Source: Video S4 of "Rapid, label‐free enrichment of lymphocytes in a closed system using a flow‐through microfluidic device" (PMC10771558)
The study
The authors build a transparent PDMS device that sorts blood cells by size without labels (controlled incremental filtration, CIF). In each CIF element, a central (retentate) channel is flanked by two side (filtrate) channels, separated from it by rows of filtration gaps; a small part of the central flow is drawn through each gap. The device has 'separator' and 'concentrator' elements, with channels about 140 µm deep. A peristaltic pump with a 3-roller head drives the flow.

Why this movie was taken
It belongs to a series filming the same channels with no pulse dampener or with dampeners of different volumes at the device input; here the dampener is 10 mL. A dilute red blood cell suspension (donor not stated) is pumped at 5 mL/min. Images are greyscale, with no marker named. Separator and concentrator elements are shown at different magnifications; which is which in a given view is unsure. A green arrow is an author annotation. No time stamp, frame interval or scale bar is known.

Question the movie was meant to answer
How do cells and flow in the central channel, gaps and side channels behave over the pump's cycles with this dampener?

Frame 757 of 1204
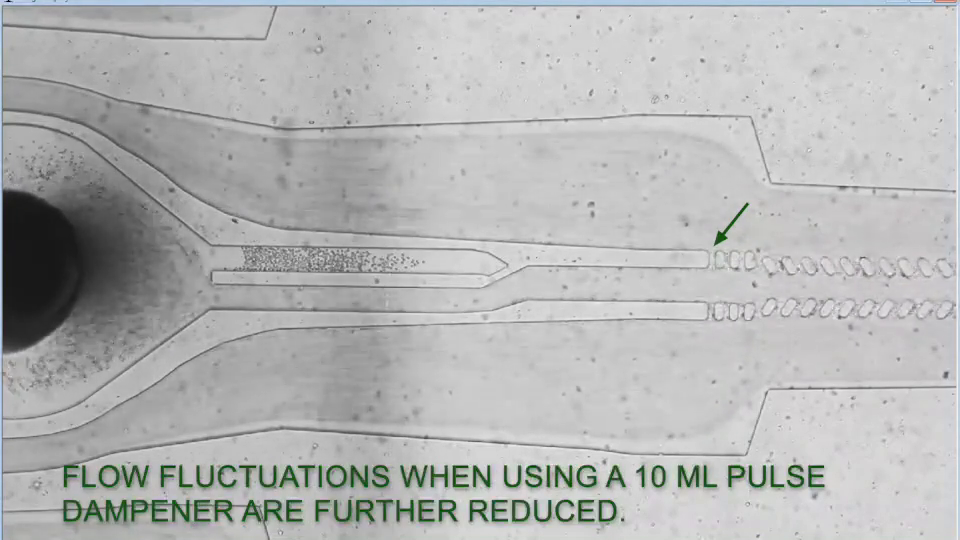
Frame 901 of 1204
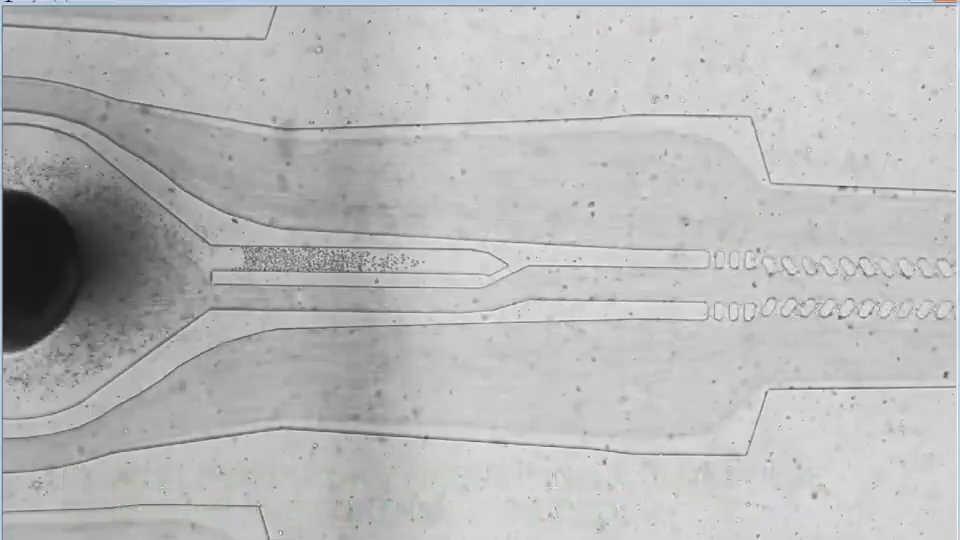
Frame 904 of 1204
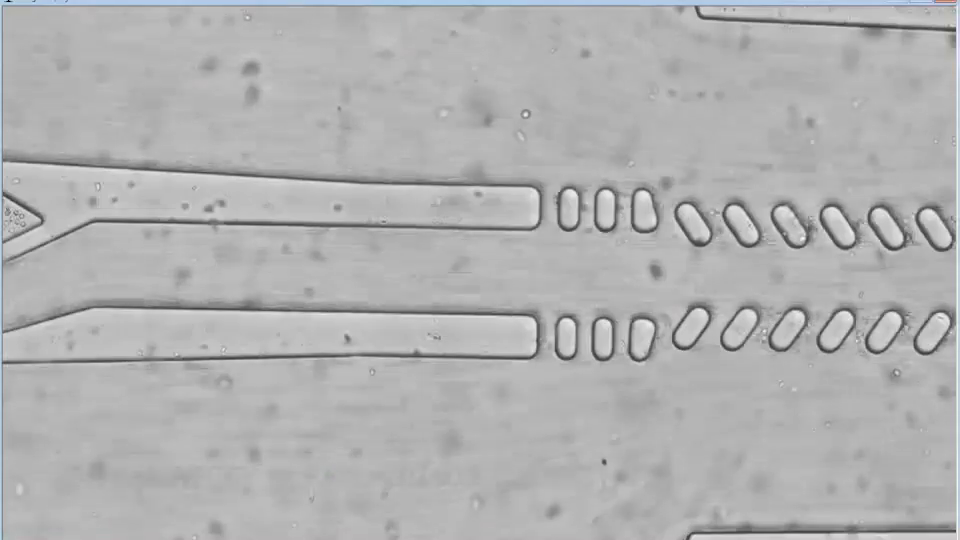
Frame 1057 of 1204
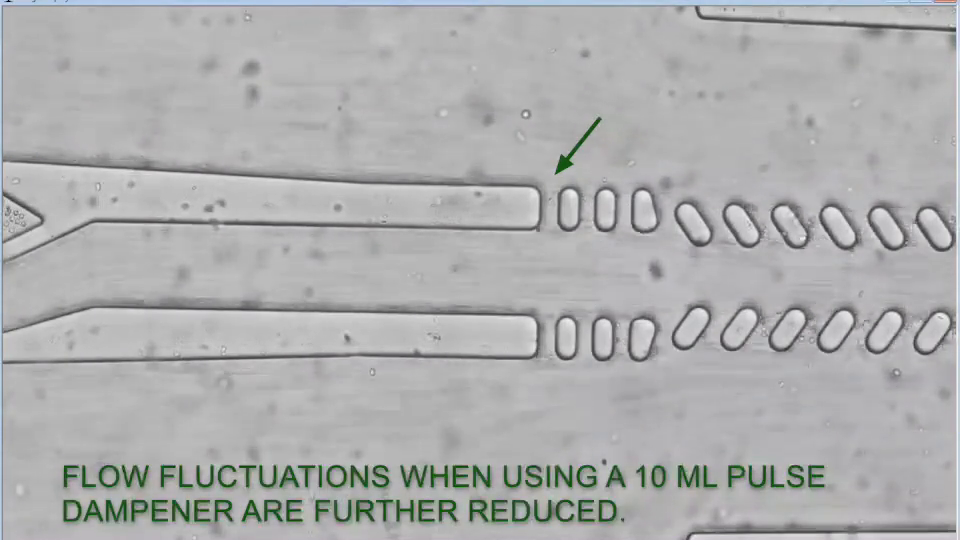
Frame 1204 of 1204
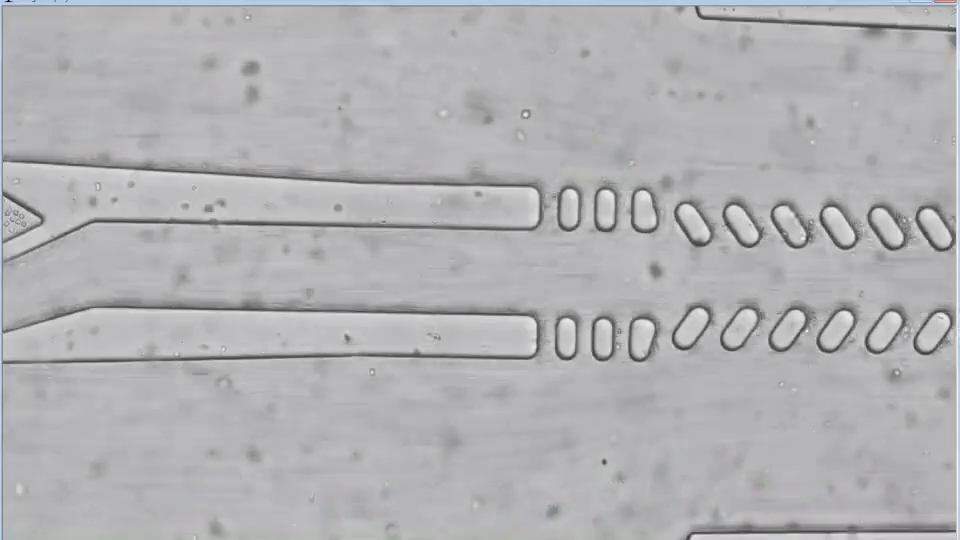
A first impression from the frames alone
The retentate stall has a spatial border at the last gaps: cells freeze downstream while cells upstream and in the filtrate keep streaking. Near frame 1032 single cells are sharp along the exit channel. They lengthen into short dashes near the last gaps and are lost as blur among the posts, while both filtrate channels stay streaked. This rules out a general refocus or a sharper compressed frame. By volume conservation, if central flow upstream continues while the exit nearly stops, most of it must leave through the last gaps at that instant. The layer skimmed there would thicken sharply, even though the filtrate paths look steady. Large cells could then be lost at the last gaps in a brief part of each stroke. The same local freeze near 688, in the wider view, supports it. That the last gaps take the diverted flow is inference.

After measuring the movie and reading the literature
Pump pulses briefly stall the sorter's waste exit
At one moment of some pump strokes, cells in the exit channel for large cells stand almost still while cells just upstream keep moving and turn towards the last side gaps; with no pulse damping a dead spot appears upstream in every stroke, which suggests, but does not prove, that the exit briefly runs backwards.

The device skims fluid sideways from a central stream, so large cells stay in the middle and leave by a small exit. The first reader noticed one frame in which cells in that exit looked frozen while the rest kept streaking.

What could not be shown comes first. No cell could be tracked, so neither backflow nor a rise in gap flux was measured. An indirect test of backflow, the tilt of streaks between the dead spot and the exit, was inconclusive: of six cases one was clear, two borderline, two ordinary and one contrary.

The observation itself is real. In frame 1033 cells are sharp along the exit, become dashes at the upright posts and are lost as streaks among the angled posts. It happens in 3 of 101 sampled frames, in 3 of 11 strokes, and once in the wider view. In all three the sharpness ends at the last gaps while the side channels do not change. All three fall at one phase of a pump period measured without them. Other frames close to that phase are not frozen, so the stall is brief and perhaps not in every stroke.

The other movies act as a dose series. Without a dampener an exit freeze was caught in 10 of 10 strokes, with 5 mL in 3 of 10, with 30 mL in none of 100 frames. The undamped movie adds something: in 10 of 10 strokes a small still patch sits among the posts, in 7 of them while the exit is fully blurred again. The simplest reading is two opposed streams meeting, that is, a reversed exit. No such patch was found with 5, 10 or 30 mL.

The interpretation is partly supported. In 6 of 6 freezes with 5 or 10 mL the streaks at the last gaps splay more than in any ordinary frame, as expected if flow is turned out there. For this movie, forward diversion without backflow is the likelier account; for the undamped movie it is not enough. A thicker skimmed layer and loss of large cells are untested.

The authors already make the practical point: their caption notes outflow of retentate cells in each undamped pulse, the arrow here marks the last gap, and purity rises from about 73% to 89% with the large dampener. They do not describe the stall or the dead spot in what I read. Damping pump pulses to protect a cell separator is known elsewhere. This is a mechanical detail of a known problem in one device. High-speed tracking at the last gaps, with different outlet tubing, would settle it.

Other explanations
1. Compression key frame or a sharper frame: against, confined to one channel, at one pump phase (3 of 3) and 0 of 100 frames with 30 mL. 2%.
2. Refocus: against, walls and side channels unchanged and sampled neighbours at baseline. 1%.
3. The whole element slows and the exit merely falls below the blur limit first: against, splay in 6 of 6 damped freezes exceeds every baseline frame, and undamped patches are local with the exit at baseline in 7 of 10 strokes. Some upstream slowing is not excluded. As sole cause 10%.
4. The first reader's version, forward flow diverted with no backflow: fits all 3 freezes of this movie and all 3 with 5 mL, where 0 separate patches were found; does not explain the 10 of 10 undamped patches. For the 10 mL movie this is the more likely reading, about 65%.
5. The mirror case, inflow from the side channels with a diverging dead spot: gives the same streak axes. Disfavoured because the authors state outflow in each pulse and normal flow is outward (Figure 1). 8%.

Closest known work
PMC10771558 (the source, opened): nearest. Same device, place, pulse-wise outflow and damping trend; it does not describe the stall, its border, its phase or the upstream still patch.
PMC8470376 (opened, keyword passages): nearest other paper; a spiral cell separator whose efficiency depends on flow rates, with trapped-air buffers against peristaltic pulses. Same problem and cure; no outlet stall or reversal in the passages read.
PMC9376077 and PMC11850925 (opened, keyword search only): blood-cell separation devices, the former CIF; no match for peristaltic, dampen, pulsat or backflow.
PMC10146691 (abstract only): compliance of chip and tubing in pulsatile blood flow; no separator.
PMC13702354 (abstract only): hydraulic stabiliser against peristaltic fluctuation; no split outlet.
Left as new: the timing and place of the exit stall, and the upstream dead spot in undamped strokes.

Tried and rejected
Splay between patch and exit as a test of reversal: 1 of 6 clear, 2 borderline, 2 ordinary, 1 contrary; inconclusive.
Splay in undamped freezes: 8 of 12 within the top 3% of baseline, 3 ordinary (1012, 1042, 1075), 1 opposite (1018).
Horizontal autocorrelation length as speed: separates frozen from moving exit but saturates upstream.
Cell signal in upright-post gaps by phase: about doubles after the freeze with 10 mL but dips around it with none; it mixes cell number with blur, so it neither supports nor refutes a rise in gap flux.
Small-window angles: too noisy.
Concentrator exit: no freeze with 5, 10 or 30 mL (ratios up to 1.4); up to 1.7-2.1 with none, weak and not pursued. The claim is therefore limited to the separator.

